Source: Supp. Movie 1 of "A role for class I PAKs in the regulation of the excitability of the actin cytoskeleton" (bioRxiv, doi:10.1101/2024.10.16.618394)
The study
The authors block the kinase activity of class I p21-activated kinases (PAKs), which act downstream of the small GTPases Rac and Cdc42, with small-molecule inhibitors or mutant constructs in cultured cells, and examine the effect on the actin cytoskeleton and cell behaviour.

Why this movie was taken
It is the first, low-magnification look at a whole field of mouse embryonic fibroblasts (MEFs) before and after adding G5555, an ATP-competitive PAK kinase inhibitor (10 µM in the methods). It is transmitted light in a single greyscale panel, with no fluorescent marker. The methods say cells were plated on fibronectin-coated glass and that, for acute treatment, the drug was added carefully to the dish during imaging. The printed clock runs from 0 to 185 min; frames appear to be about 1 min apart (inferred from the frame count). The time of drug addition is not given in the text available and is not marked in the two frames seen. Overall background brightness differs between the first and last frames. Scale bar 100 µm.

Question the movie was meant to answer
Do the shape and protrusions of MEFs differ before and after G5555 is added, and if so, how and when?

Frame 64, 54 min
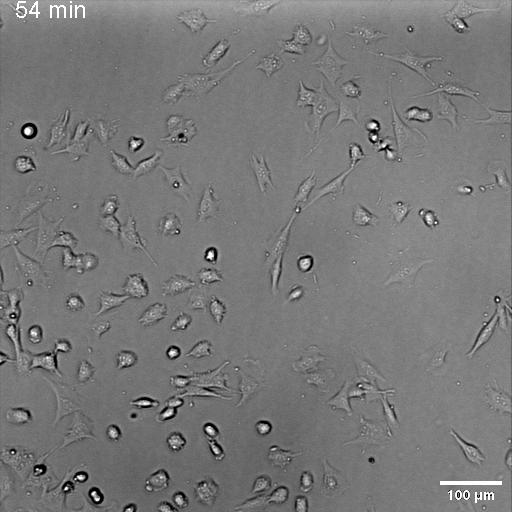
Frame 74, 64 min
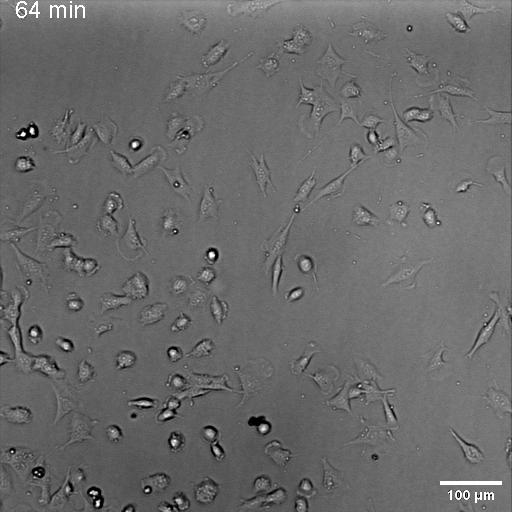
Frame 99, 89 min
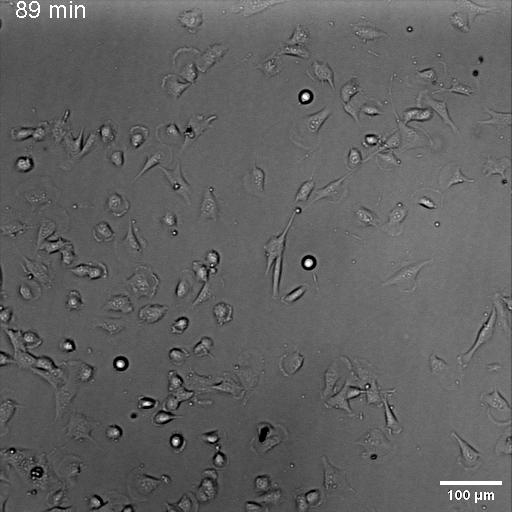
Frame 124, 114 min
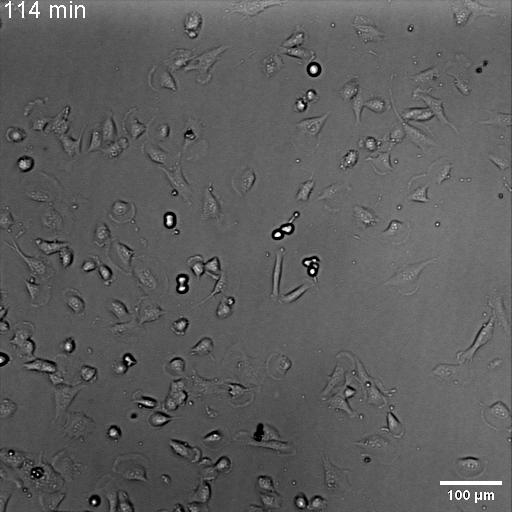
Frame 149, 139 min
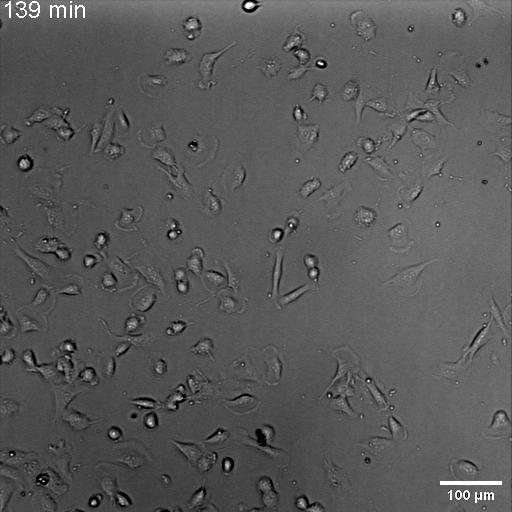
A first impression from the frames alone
A cell forms a nearly all-round sheet before becoming elongated, as if polarity is reset. Seen: by about 79-85 min this formerly compact, scalloped cell has a broad thin margin around much of its body. A large curved outline is still visible at 101-107 min, but by 112-114 min the body is elongated and the surrounding sheet much reduced. Known: Rac-driven spreading can be radially symmetric before polarity emerges, and circular ruffles or actin waves can trace ring-like edges. Inference: smooth lamellae after G5555 may begin as symmetric protrusion, with fans arising when the ring breaks on one side, rather than as a switch of an existing front. The movie cannot tell a cell edge from a dorsal ring.

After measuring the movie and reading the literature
The "ring" starts as a one-sided fan
After the PAK inhibitor is added, this one fibroblast first grows a thin sheet on one side, and the sheet widens and persists while the body stretches out behind it, so the movie gives no support for an all-round sheet that later breaks into a fan.

The first reader saw a scalloped fibroblast open a margin around most of its body after the PAK inhibitor, then lose it as the body elongated, and proposed that fans arise when a symmetric ring breaks on one side. Missing tests first: there is no vehicle movie and no marker in this cell, and onset was not scored blind in all cells. Cause and mechanism are therefore untested here. What can be tested is the shape of the edge in this one cell.

The cell does change. Before drug it is scalloped. At frames 78-84, 26-32 min after the G5555 card, a thin crinkled sheet appears on the upper right. Unwrapped around the cell centre, the advancing edge lies between about -40 and +90 degrees: toward the upper right it goes from 13 to 20 px between frames 72 and 104-110, and toward the right from 14 to 22 px between frames 84 and 104. The upper-left ridge is there before the sheet and stays at 13-17 px, so I read it as the body's halo.

The trace has limits. The raw detector finds ridges at 16 of 18 angles at frame 98; I set aside the halo and neighbours by eye. At frames 106-112 faint lower ridges could belong to neighbours or to this cell, so a brief near-full outline is not excluded. The one-sided start is firmer than the claim that the outline never closes.

The second half of the finding also differs. The sheet does not withdraw at 112-114 min. It fades, but its edge is still 18-19 px from the centre, against 20-23 px at frames 102-106, and the arc widens to about 200 degrees by eye. The body elongates from an aspect ratio of 1.0-1.2 to about 2.2, roughly parallel to the front, as in a crescent-shaped fan cell.

In 15 hand-picked cells, scored by eye at coarse steps, 0 of 15 was seen to start all-round, with one or two ambiguous. One neighbour's arc moved around the cell. In LifeAct, 0 of 2 movies with drug addition start all-round.

The source paper already reports a new, steadily expanding protrusion and fan-like lamellipodia, with about 1.4 protrusions and about 30% cortactin-marked perimeter per treated MEF. It also plots MDA-MB-231 cells with a full cortactin perimeter. The nearest paper opened, its published version PMC12273633, says the same. Only the trace of one cell is added, and it agrees. Interest is low.

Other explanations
1) Near-symmetric spreading, then symmetry breaking (about 8%). For: round outline and unassigned lower ridges at f106-112; the tracer returns ridges at 16 of 18 angles on each of two other cells at f118, though it cannot tell halo from sheet. Against: onset at f78-100 is one-sided by eye, the upper-left ridge does not advance, and the sheet does not collapse.
2) Dorsal ruffle or internal actin ring, not the cell edge (about 5%). For: crinkled bright line at f88-100; such rings occur in this system. Against: it is the outermost contour and moves outward. Transmitted light cannot exclude ruffling on top of the edge.
3) A lateral wave sweeping round the edge (about 5% for this cell). For: neighbour (118, 208), arc at top/right at f68-90 and below at f96-122 (1 cell). Against: here the arc stays centred right/upper right.
4) Focus or lighting artefact (about 2%): brightness falls steadily and local background was subtracted; the edge is followed for over 50 frames.

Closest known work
Nearest opened: PMC12273633 (passages), the published version of this preprint. Same: G5555-treated MEFs form a new, steadily expanding protrusion and polarise. Differs: no angular tracing of onset. What is left as new is only the trace of one cell, which agrees with it.
PMC6997127 (passages): FRAX597-treated mouse fibroblasts keep lamellipodia, 'even slightly enhanced'; fixed at 2 h, no onset.
PMC3206032 (passages): ventral F-actin waves in U2OS and other cells, away from the edge; no PAK inhibitor in the passages read.
PMC3817791 (searched for isotropic-spreading terms, no match).
Not opened, abstract openings only: PMC4289068 (circular dorsal ruffles as excitable waves in fibroblasts); PMC6432713 (excitable Ras breaks PIP3 symmetry in Dictyostelium).

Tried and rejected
The first ridge detector had a threshold inflated by background patches that contained cells and missed even the visible edge; redone in a check. The second one finds the visible edge but does not separate sheet, halo and neighbours: it returned ridges at 16 of 18 angles for the traced cell at f98 and for two other cells at f118, and 13 of 18 for one of those at f126. Its hits at 100-150, 200-310 and (after f112) 340-0 deg were set aside by eye against the polar images, which is a judgement. Aspect ratio before f90 was unstable and not used. A check failed on an indexing error. No automated population count and no statistical comparison with pre-drug frames was made, so whether untreated cells make such arcs as often was not measured; one pre-drug frame (f38) shows scalloped or spiky cells and no clear smooth fans by eye.

